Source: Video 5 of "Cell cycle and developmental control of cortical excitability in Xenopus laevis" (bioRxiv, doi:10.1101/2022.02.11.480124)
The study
The authors use live confocal imaging of Xenopus laevis oocytes, artificially activated oocytes and early embryos to measure cortical excitability, meaning the ability of the cell cortex to generate travelling waves of F-actin, during early development.

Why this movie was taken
It is the low-magnification view of a whole young embryo, complementing high-magnification films of small patches of cortex. The embryo was fertilised in vitro and injected with Alexa Fluor 647-conjugated UtrCH protein, a probe that binds F-actin (grey; brighter means more F-actin). No drug treatment is stated. Single panel. The embryo was gently compressed with a coverslip at room temperature and imaged with a 10x/0.40 dry objective on a laser scanning confocal; frames are maximum intensity projections of z-series with 5 µm steps. The printed clock is min:sec, from 00:00 to 155:40; frame count and clock suggest about 20 s between distinct images (inferred, not stated). Scale bar 250 µm.

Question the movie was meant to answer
How does the cortical F-actin pattern across the embryo surface behave over time during early development, and does it relate to the cell cycle?

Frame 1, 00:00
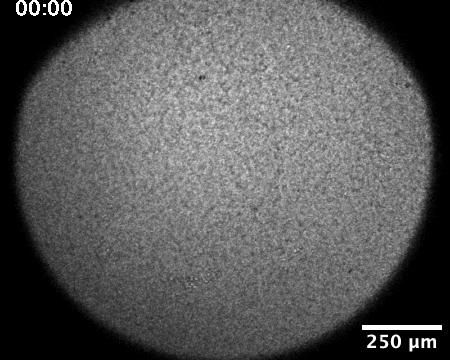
The subject is a single giant cell, a fertilised *Xenopus* egg that has not yet cleaved: one continuous cortex spans its roughly 1.3 mm width, with no furrow or cell border in view. Beneath the plasma membrane lies a thin layer of F-actin, myosin and their regulators, which UtrCH reports by binding the filaments.

In other work on frog and starfish eggs and embryos, this cortex behaves as an excitable medium. Active Rho amplifies itself through the activator Ect2 and drives actin assembly. The F-actin then brings in inhibition, probably through Rho-inactivating GAPs such as RGA-3/4, so activity travels as waves with a quiet zone behind. Cdk1, the mitotic kinase, is known to influence this circuit. In *Xenopus* the first cycle lasts roughly 90 min and later ones about 30 min, so 155 min should allow several cycles, testing whether cortical actin changes with them across the whole embryo.

At present the cortex carries F-actin throughout in a fine, irregular mottle, without broad bands or fronts. The gentle brightness gradient may reflect the cell's curvature or uneven illumination as much as actin density. The mottle could be small waves, static actin clusters or partly noise; one frame cannot show motion or fix the cell-cycle phase.

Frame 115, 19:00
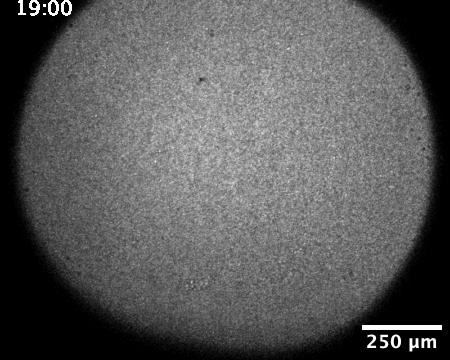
The cortex goes through one transient burst of actin patterning that sweeps across the egg, then returns to a quiet state without dividing. F-actin patches coarsen slightly by 06:20. A high-contrast network of actin-rich clusters and depleted gaps then rises on one side at about 07:00 and reaches the far side roughly 2 min later, peaking near 08:40 and 10:00 respectively. It fades in the same order, half gone by about 12:00 on the first side and 14:30 on the last, and from 16:00 to 19:00 the surface is smoother than at the start, so part of the initial mottle was real actin structure. Fixed surface specks stay visible, so defocus alone is an unlikely cause.

The egg bulges on the side that leads and then rounds up, suggesting that contractility changed along with the actin. Probably a cell-cycle signal, such as changing Cdk1 activity, reaches one region before the other and briefly makes the Rho-actin circuit more excitable. Within the burst, patches tend to keep heading the same way from one image to the next, at roughly 0.2 µm/s, as wave fragments would, although the pattern is close to the resolution limit. With no furrow or nuclear marker the phase remains unknown.

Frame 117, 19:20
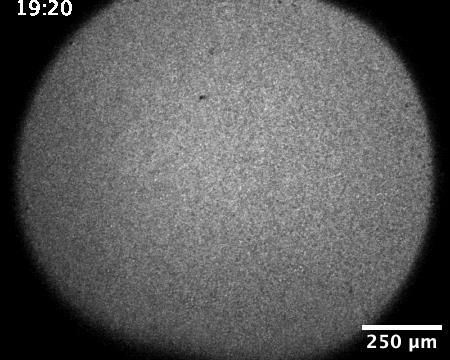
The cortex stays in its quiet state: after the burst around 09:20 has faded, F-actin remains a fine, nearly uniform mottle, with no rebuilt network, broad front or furrow 20 s later. The egg as a whole shifts by roughly 55 µm, and its surface specks and outline move together in the same direction with nearly unchanged spacing. That pattern fits a displaced or recentred sample better than cortical flow or contraction, which should stretch or converge the surface or deform the egg, so the shift says little about actomyosin activity.

Underneath, the Rho-actin circuit is probably below the level needed for large, coordinated patterns, although F-actin is still present across the cortex. Weak waves smaller than this magnification resolves could persist. Twenty seconds is too short to tell a lasting cell-cycle phase from a pause, and the phase remains unidentified.

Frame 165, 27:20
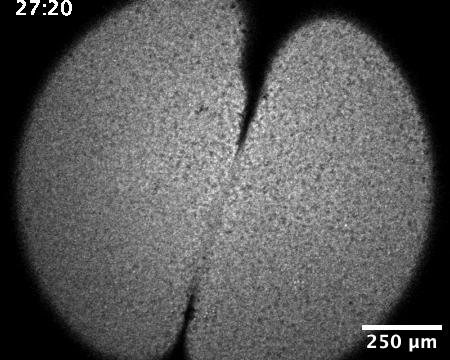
The embryo enters its first visible cleavage, and the cortical F-actin pattern returns as it divides. By 20:40 a furrow indents one margin with a bright streak of F-actin at its tip, probably part of the actomyosin contractile band built where the mitotic apparatus locally activates Rho. The notch advances about 400 µm by 27:20, while the streak disperses. A second cleft has entered from the opposite margin by 24:40, and by 26:00 a shallow groove links the two, so they are probably arms of one furrow around the egg. The daughters are still joined in the middle.

From about 23:20 the mottle coarsens, first near the leading tip and over the daughter on that side, and by 27:20 on both sides of the furrow. Since the quiet state came just before cytokinesis, it was probably mitosis, with high Cdk1 restraining excitability and its fall releasing it. Tension from the furrow might also coarsen the actin.

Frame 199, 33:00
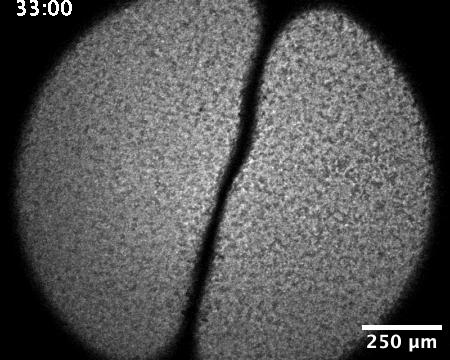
The embryo completes its first visible cleavage across the imaged surface, and the cortical actin pattern keeps strengthening as the daughters separate. The two furrow arms meet between 28:20 and 29:20, confirming that they belong to one furrow. The cleft then widens to roughly 40 µm as its floor drops out of view. The cells may still be joined deeper down, since *Xenopus* furrows are known to keep deepening with new membrane after the surface divides.

From about 30:00, F-actin in one daughter gathers into coarser, higher-contrast clusters and gaps, and by 33:00 these reach its outer margin. The sister coarsens less, mainly toward the end where the furrow first cut in. Strong patterning far from the cleft weakens furrow tension as the main cause and favours a cell-wide release of excitability, probably as Cdk1 falls after mitosis. The daughters' difference might reflect slightly offset cycles, unequal compression or imaging depth. In the leading daughter each small patch of cortex brightens, dims and brightens again about every 80 s, the repeated local pulsing expected if F-actin feeds back to shut off the Rho that built it.

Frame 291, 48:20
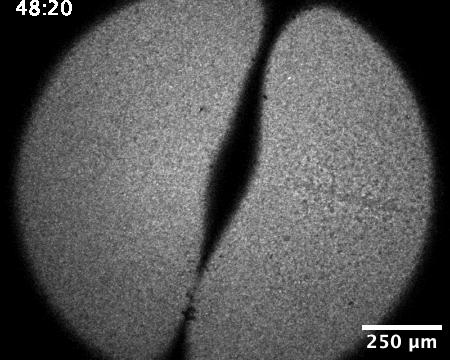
The cortex completes a second rise and fall of actin patterning, now within each daughter. F-actin clusters peak by about 35:20 in the leading daughter. In its sister the peak passes along the cell, from about 37:00 at the end where the furrow first cut in to about 43:00 at the opposite end, and both daughters are nearly smooth by 46:00. The same lag on rise and fall favours slightly offset cell cycles over unequal compression or imaging depth.

In both daughters, quieting begins mid-cell and reaches the ends last. The leading daughter is half faded at its middle by about 38:40 but at its ends only by about 42:00. In other work mitosis in *Xenopus* egg extract starts at nuclei and spreads outward (PMC7314552), so probably Cdk1 activation spreads from near the nucleus as mitosis approaches, suppressing the Rho-actin circuit; it is not measured here. This peak follows the 09:20 burst by roughly 27 min, close to the known cycle length.

By 48:20 mild mottling returns in the leading daughter around a faint line crossing its middle, while the first cleft opens to about 150 µm there. This may be the second cleavage starting at right angles to the first, though no deep furrow is visible yet.

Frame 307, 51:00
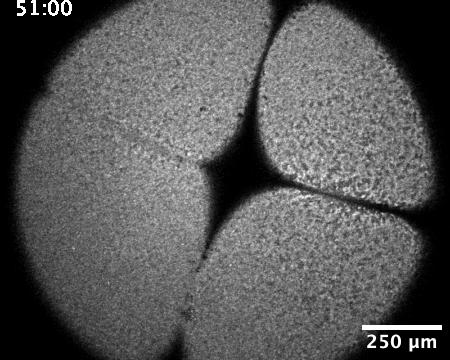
The embryo begins its second round of cleavage, confirming that the faint line at 48:20 marked a new division plane, and cortical patterning returns with it. In the leading daughter, a furrow notches the outer margin by 48:40 and a corner forms at the first cleft by 49:20. They join across the visible surface by 51:00, roughly at right angles to the first plane. The sister shows a similar groove from its cleft side by 50:40 and a slight outer notch at 51:00. Its lag of about 2 min again fits offset cell cycles.

F-actin clusters coarsen first beside the new furrow, then outward through both halves of the leading cell, more strongly in one. Probably Cdk1 falls first near the mitotic apparatus, releasing Rho-actin excitability as mitosis ends, though local furrow signals could contribute. Brighter furrow rims may reflect contractile actin or folded cortex. Furrow onset follows the first by about 28 min, strengthening the cell-cycle link.

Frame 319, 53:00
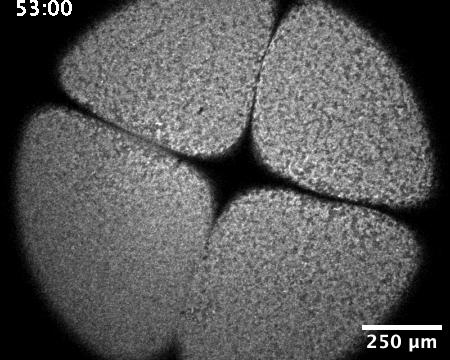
The sister completes its second cleavage across the visible surface, giving four cells about 2 min after the leading daughter's furrow joined up and keeping the earlier lag. Its outer notch cuts inward while the corner at the central gap extends outward. A shallow groove links them by 52:40, and by 53:00 they form one cleft whose floor is still faintly visible midway.

F-actin clusters coarsen beside this furrow by about 52:00, then spread through one new cell. The other coarsens mainly near the furrow and central corner, its far end staying smooth. In the leading pair, patterning now covers both cells, supporting release of Rho-actin excitability spreading outward from the division zone, probably as Cdk1 falls. In both pairs, the stronger cell lies on the same side of the second plane, so embryo position, tilt or compression may also contribute.

The central gap shrinks as neighbours close along the first cleft, perhaps by relaxing after mitosis or adhering.

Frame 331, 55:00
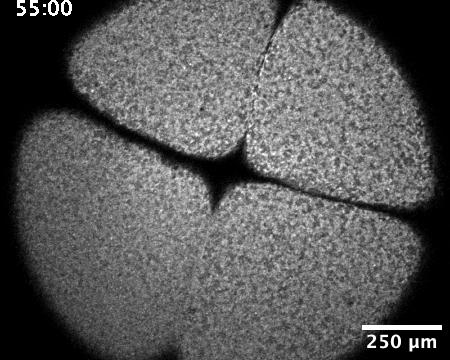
The embryo deepens its newest furrow while F-actin patterning spreads through all four cells. Between the sister's two daughters, the cleft floor sinks from view by 53:20. The gap then widens to roughly 30–40 µm, and one cell's outer end draws inward by about 30 µm. Its central surface speck hardly moves, so this is local reshaping at the margin, probably from continued ingression or cortical tension.

Along the older first cleft the opposite happens: cells press together from both sides of the central gap, shrinking it. Bright F-actin spots along one seam may mark contacts or folded cortex; adhesion is not measured.

In the slowest cell, mild coarsening moves from the furrow and central corner toward mid-cell, leaving its far end smoothest. The other three stay coarse to their margins. This supports a delayed outward release of excitability, probably as Cdk1 falls, though tilt or compression could still mute that far end. In the leading pair's stronger cell, clusters tend to keep their heading from one image to the next at roughly 0.2 µm/s, so they behave as travelling wave fragments rather than static patches.

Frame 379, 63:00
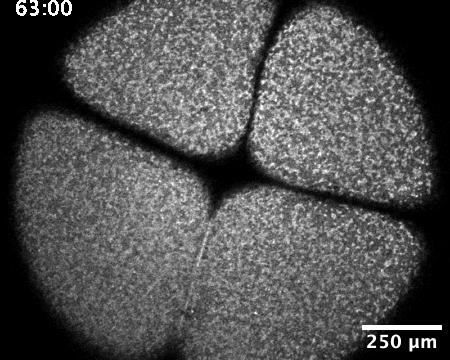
The four cells stay undivided and raise their cortical excitability further, in two steps. Until about 59:00 F-actin forms a mesh with dark gaps, and in the leading pair's stronger cell each spot brightens again about every 100 s. From 60:20 the mesh resolves into discrete bright clusters on a dimmer background, which last longer at each spot and no longer return within 2 min. In other work frog wave period lengthens through interphase and peaks just before mitotic entry (PMC10918254), so this slower, stronger state probably marks late interphase. The stronger cell of the leading pair changes first, and by 61:40 its partner and the stronger cell of the sister pair follow. By 63:00 the slowest cell has coarsened only modestly. This comes about 14 min after second-furrow onset, as the previous peak in the leading cell followed the first. Lineage timing alone does not explain the ranking: patterning also fades across the embryo, so position, tilt or depth probably matters.

The first cleft behaves differently at its two ends. Between the stronger cells the seam reopens to about 25 µm and corners round, perhaps from rising cortical tension. Between the weaker cells a thin F-actin line appears, possibly a contact or folded cortex.

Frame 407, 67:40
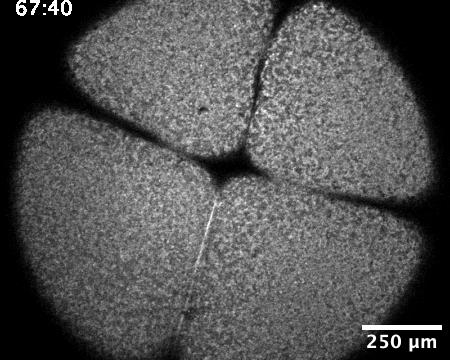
The four cells begin a third decline in cortical excitability, with no new furrow in view. The leading pair keeps bright clusters, some joined in the stronger cell into short winding ridges, until about 66:00, then fades quickly: both its cells are half faded near 67:00. The sister pair's stronger cell loses contrast more gradually and, like the slowest cell, is still fading at 67:40, so this lineage keeps a lag of a minute or two. By 67:40 the leading stronger cell's middle and outer side are fine-grained, while clusters persist along the first cleft and at the far tip. Its partner also stays coarser near the seam. This resembles the earlier mid-cell-first quieting and probably reflects Cdk1 rising outward from around the nucleus before mitosis. Peaks near 35:20 and 63:00 in the leading lineage are about 28 min apart, again close to cycle length.

Meanwhile, neighbours close together and the central gap shrinks, perhaps as cortical tension relaxes. Between the weaker cells, the F-actin line brightens and lengthens, more consistent with a growing contact than a passing fold, though adhesion is unmeasured.

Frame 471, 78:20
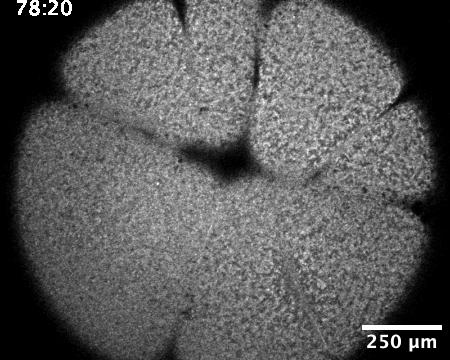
The embryo finishes its third quiet phase and enters a third round of cleavage, repeating the order of F-actin fading, quiet, renewed patterning, then furrow. Clusters linger last along the first cleft at 69:20, and all four cortices are nearly smooth by 73:00, probably in mitosis with high Cdk1 damping the Rho-actin circuit. Mottling returns faintly by 74:40 in the leading pair's stronger cell and clearly in three cells by 76:40. By 78:20 that cell is furrowing from its outer margin and from its seam, its neighbour across the first cleft has an outer notch, and the third shows a faint groove flanked by bright clusters. Onset is again about 28–29 min after the previous round. The slowest cell stays smooth and unfurrowed, which favours a real cycle delay over tilt alone.

Cells close together while quiet, with thin F-actin lines along several seams. As patterning returns the lines fade and the central gap widens, perhaps through rising tension, so I would revise the earlier "growing contact" to a reversible one.

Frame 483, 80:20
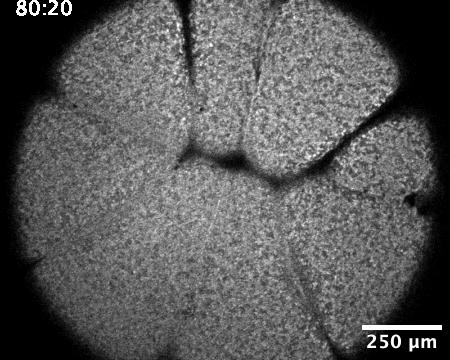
The embryo carries its third cleavage round into all four cells, and the cell whose cortex recovered last is again the last to furrow. In the leading cell, furrow arms from the margin and seam join across the surface by 79:00. The cleft then widens to roughly 30-40 µm and opens into the central gap, with bright F-actin clusters along its rims, probably contractile actin or folded cortex. Its neighbour across the first cleft extends the outer notch inward and forms a corner at the gap by 79:20, while the third cell's groove deepens toward its outer margin. These three regained patterning within about a minute of one another, so their furrow order is not set by recovery alone.

By 80:00 the slowest cell also notches its margin, with a faint groove pointing toward the gap by 80:20 as its smooth cortex becomes mildly mottled. Its late division supports a real cycle delay, probably a later fall in Cdk1 both releasing Rho-actin excitability and permitting cytokinesis.

The first cleft closes to a thin seam between the stronger cells although both stay coarsely patterned, so high excitability does not by itself pull neighbours apart.

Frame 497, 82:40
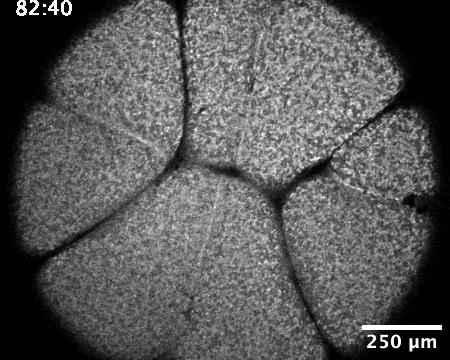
The embryo completes its third cleavage across the visible surface, giving eight cells. The neighbour across the first cleft joins its furrow arms by about 81:20; the third cell has a continuous cleft by about 82:00. The slowest cell finishes last: its outer notch extends inward along the shallow groove and reaches the central gap by 82:20–82:40. Cytokinesis in this cell thus repeats its lag in cortical patterning.

F-actin clusters coarsen in the upper pair's outer cell, and beside the third cell's furrow. The slowest cell's two daughters remain finest-grained, only mildly mottled, as expected if Cdk1 falls there later and Rho-actin excitability recovers later.

The new furrows gape while the older clefts close. Cells meet so tightly along the first cleft that its seam nearly vanishes, and thin F-actin lines brighten along the second cleft on both sides. Probably ingression reshapes the cells and presses older faces together. Such lines now strengthen beside coarsely patterned cortex, weakening my link between rising excitability and their loss.

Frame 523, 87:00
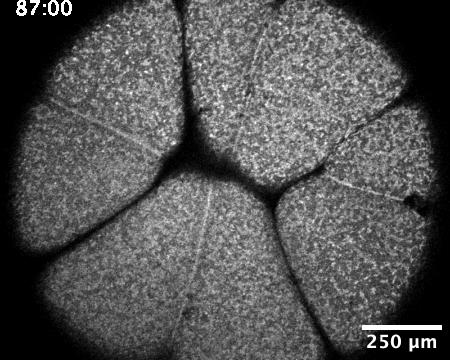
The eight cells stay undivided while cortical excitability climbs and spreads through them. F-actin resolves into brighter, discrete clusters, most clearly in the outer cell of the upper left pair and in the lower cell of the right pair. The latter was fairly fine-grained at 82:40, coarsens from about 84:40, and carries short, curved ridges toward its margin by 87:00. The slowest cell's daughters coarsen only slightly, keeping the lag. About 9 min after third-furrow onset, this fits interphase with low Cdk1 letting the Rho-actin circuit run.

The central gap opens, slowly until about 85:20 and then quickly: its visible floor sinks away and the corner of the upper cells draws back, leaving a gap roughly 80–100 µm across. Continued ingression and rising cortical tension probably both contribute.

Meanwhile the F-actin lines along the older clefts sharpen, and one now runs nearly to the lower margin. Older faces therefore stay pressed together despite rising excitability, so tension effects depend on the contact.

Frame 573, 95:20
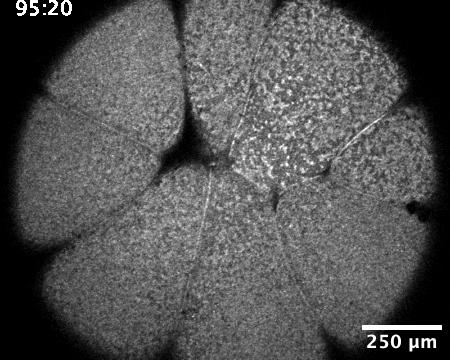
The embryo begins its fourth decline in cortical excitability, with cells peaking and fading one by one and no new furrow in view. The lower right cell and the upper left outer cell carry strong F-actin clusters until about 88:20, then fade, the former nearly smooth by 94:00. The small right cell and the top middle cell peak around 90:00–91:20. The large upper right cell resolves into bright clusters from 91:20 and keeps them at 95:20, especially toward the embryo's centre. These clusters hold their heading from image to image, moving at roughly 0.15–0.2 µm/s, so they are travelling fragments of activity. Texture changes sharply at some seams, so each cell probably runs its own Rho-actin rhythm, with rising Cdk1 damping it before mitosis. These peaks follow the one near 63:00 by roughly 25–29 min.

Quieting cells flatten together: the lower clefts narrow to seams and much of the central gap closes after 92:40, perhaps as cortical tension falls. An F-actin line brightens along the upper right cleft, but lines beside the smooth left and lower right cells fade, so these lines do not simply mark quiet cortex.

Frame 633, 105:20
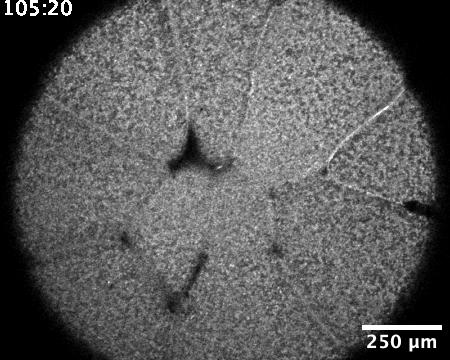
The embryo completes its fourth quiet phase and recovers excitability cell by cell, so no moment is silent everywhere. The large upper right cell loses its F-actin clusters last: both ends stay patterned at 97:00, and only its centre-facing end by 98:40, leaving a trace by 100:20. By then mottling is already returning in the upper left outer cell and lower right cell. It spreads to the top middle and small right cells by 103:40, and to the upper right cell's outer part by 105:20. Recovery comes about 26 min after the previous one, probably as Cdk1 falls after mitosis. The embryo's centre, among the last regions to fade, stays smoothest, suggesting a delayed phase.

Neighbours flatten into a rounded outline during quiet, consistent with low cortical tension. In the lower half, dark pits appear on older clefts near the smooth–mottled boundary, and the lower cleft reopens as a short slit. These may be where fourth-round furrows meet older clefts, but no new cell is separated yet.

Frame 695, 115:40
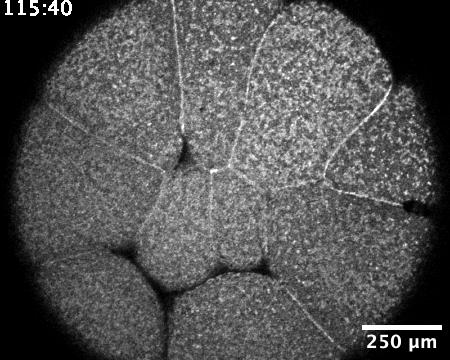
The embryo carries out its fourth cleavage in the lower half, confirming that the dark pits marked where new furrows would meet older clefts. One furrow links the left and bottom pits by 107:00. The other grows in from both sides and joins by 108:40, so two small inner cells are cut off from outer sisters. Onset is again about 27–28 min after the previous round. The upper cells recover their patterning on schedule without a visible new furrow; they may have divided out of view.

F-actin clusters brighten in most upper and right cells. The top left cell is already losing its bright clusters by 115:40, while the upper right and small right cells stay strongly patterned. The inner cells roughen only modestly, peaking near 110:00–111:00, and still carry that mild mottle at 115:40; the lower left stays fine-grained. Falling, then rising Cdk1 probably sets each cell's rhythm, though cell size, position or depth may set its strength.

F-actin lines sharpen along closed seams even beside active cortex, probably marking tightening contacts, while the lower clefts join and open.

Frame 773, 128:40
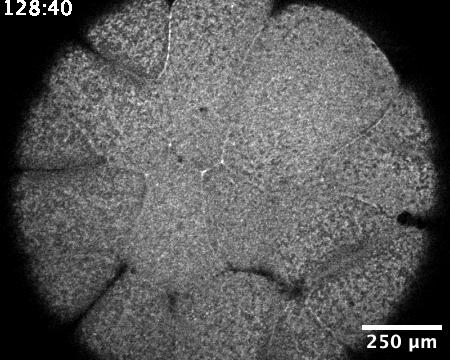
The embryo passes through its fifth quiet phase and starts another cleavage round, with neighbouring cells out of step. The upper left outer cell and the lower right cell are nearly smooth by about 120:00 and the small right cell by about 124:00, while the upper right cell keeps bright F-actin clusters to 124:20. That sharp difference across one seam supports cell-autonomous Rho-actin rhythms. The upper right cell then smooths mid-cell first and at its ends last, as before, probably as rising Cdk1 spreads outward.

By 124:20 clusters return beside a faint groove in the upper left outer cell, about 24 min after its last recovery. New furrows then cut in from the margins of that cell, the left cell and apparently the lower left, while a broad groove forms in the lower right amid coarsening actin. The inner and upper right cells are smooth by 128:40, the inner ones having kept a mild mottle past 122:00.

F-actin seam lines fade as the right-hand cells quiet, so here they follow cortical activity, unlike some earlier seams. The bright clusters of the upper right cell keep their heading between images while the cell is active, so they travel, at roughly 0.2 µm/s.

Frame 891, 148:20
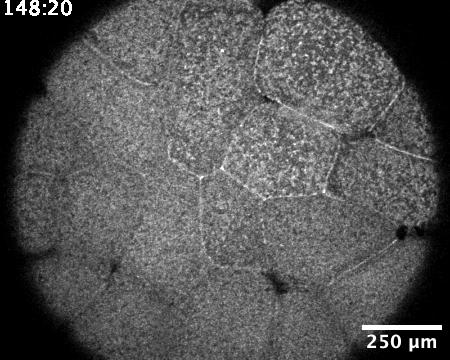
The embryo finishes its fifth cleavage round and runs through a sixth rise in cortical excitability, with quieting reaching the upper right cells last. Furrows divide the lower right and small right cells by about 132:00. The large upper right cell follows: a broad groove appears in its smooth cortex by about 131:00, F-actin clusters return first beside it and then spread outward, and the groove crosses the cell by 135:20, leaving an outer and an inner cell by 138:40.

The left and lower cells pattern only modestly and are nearly smooth by 145:00–148:20, probably as Cdk1 rises before mitosis. Clusters persist in the upper right pair and top middle cell, while the small right cells' clusters are fading by 148:20. The upper right cell's recovery comes about 28 min after its previous one, so its rhythm persists but lags.

The new upper right cleft narrows to an F-actin-lined seam, probably a tightening contact, although both daughters remain active. Lower right seam lines sharpen to 145:00, then partly fade beside newly smooth cortex. A mottled lobe at the left margin may herald another division.

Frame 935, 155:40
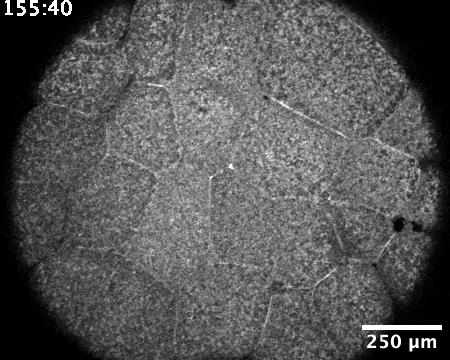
The embryo enters its sixth cleavage round as the late upper right cells lose cortical excitability. The top middle cell is nearly smooth by about 151:00, while F-actin clusters are already returning in the upper left, about 26 min after its last recovery. New furrows divide the upper left and left cells by 152:00, confirming that the mottled left lobe heralded division. Others reach the lower and right cells by 153:20–155:40, with actin coarsening beside them.

The upper right cell keeps strong clusters and short ridges until about 153:20, then fades. Its inner sister fades sooner, so even sisters drift apart. Their shared F-actin seam stays bright while the inner cell's other seams mostly weaken, so contacts differ.

Across the movie, each lineage repeats patterning, quiet, recovery and furrowing roughly every 24–29 min, increasingly out of step: late on, the upper left's quiet points come about 25 min apart and the large upper right cell's about 28–29 min. That strongly links cortical excitability to the cell cycle, probably with high Cdk1 damping the Rho-actin circuit in mitosis and its fall releasing it. Cdk1 was not measured. In this last active cell the clusters still keep their heading from image to image, at roughly 0.2 µm/s, so the patterning includes travelling fragments even though single wave cycles are barely resolved.

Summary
The *Xenopus* embryo's cortex alternates between F-actin patterning and quiet once per division. In other work, self-amplifying Rho builds F-actin, which feeds back to inhibit Rho. Cdk1 probably tunes this circuit, damping it in mitosis.

The undivided egg patterned once in a burst that crossed it in about 2 min (near 09:20), quieted by 16:00–19:00, then furrowed from 20:40. Patterning recovered from 23:20, peaked from 35:20 in the leading daughter to about 43:00 at the far end of its sister, and was nearly gone by 46:00. Later furrow rounds began near 48:40, 77–78, 105, 124–131 and 150 min. Patterning peaked again around 60–66, 87–95 and 110–122 min, with a further rise around 138–152 min. By the four- and eight-cell stages F-actin resolved into discrete bright clusters, stronger than in the egg.

Cells drifted out of step, so at 95:20 one cell was strongly patterned beside nearly smooth neighbours. Older clefts closed into seams, some lined with F-actin, and by 155:40 many smaller cells formed a nearly continuous surface.

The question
Cortical F-actin rises and falls repeatedly across the embryo, every 24–29 min, and the cycle tracks division. Cells are smoothest shortly before furrowing (16:00–19:00, 46:00, 73:00), regain patterning around furrow onset (23:20, 48:20, 76:40–78:20) and peak between divisions (35:20, 63:00). Late-dividing cells also pattern and quiet late (80:20–82:40, 131–138 min), which argues for cell-by-cell control rather than focus or a global drift.

The movie answers clearly that the pattern cycles with division. It has no phase marker, but in a companion film of the same study (Video 6) F-actin contrast is strongest as the cortical microtubule array begins to thin, low while microtubules are sparse and high again when the array refills, so the quiet state here is very probably mitosis. Patches travel at roughly 0.2 µm/s when the cortex is active, and early in a cycle each spot brightens again every 80–100 s. Complete wave cycles are barely resolved, Cdk1 is unmeasured and nothing was perturbed; tilt and depth may affect apparent strength.

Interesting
1. Quieting often starts mid-cell and reaches the ends last (38:40–42:00, 67:40, 124–128 min), while recovery often starts beside the furrow (48:20–51:00, 131–135 min). A cell-cycle signal might spread outward from the nucleus or spindle, as mitosis does from nuclei in egg extract (PMC7314552). The egg's burst crossed at about 0.5 mm/min, far faster than the roughly 60 µm/min waves there, so it may be a timing gradient rather than one relayed signal. Fairly sure of the pattern, unsure of cause. Test: image a Cdk1 sensor with UtrCH, or displace the nucleus.

2. Each cycle climbs in two steps: a fast-pulsing mesh with dark gaps after furrowing, then slower, brighter clusters before quiet (29–37 and 53–66 min). A simple fall in Cdk1 explains only the first step; the second may reflect the lengthening wave period reported through interphase (PMC10918254). Fairly sure of the steps. Test: follow wave period with a microtubule marker at high magnification.

3. Sharp differences across seams (95:20, 124:20) and drift between sisters (153:20) suggest each cell runs its own clock before the synchronous cleavages are usually thought to end. Fairly sure of the differences; compression or cell size could contribute. Test: track nuclei in uncompressed embryos and compare lag with cell volume.

4. F-actin lines along closed seams brighten and fade, sometimes with neighbouring cortical activity and sometimes against it (67:40, 78:20, 128:40, 155:40). They could be adhesions under changing tension, or folded cortex seen edge-on. Low confidence. Test: co-image C-cadherin and membrane, then cut the seams by laser or block adhesion.

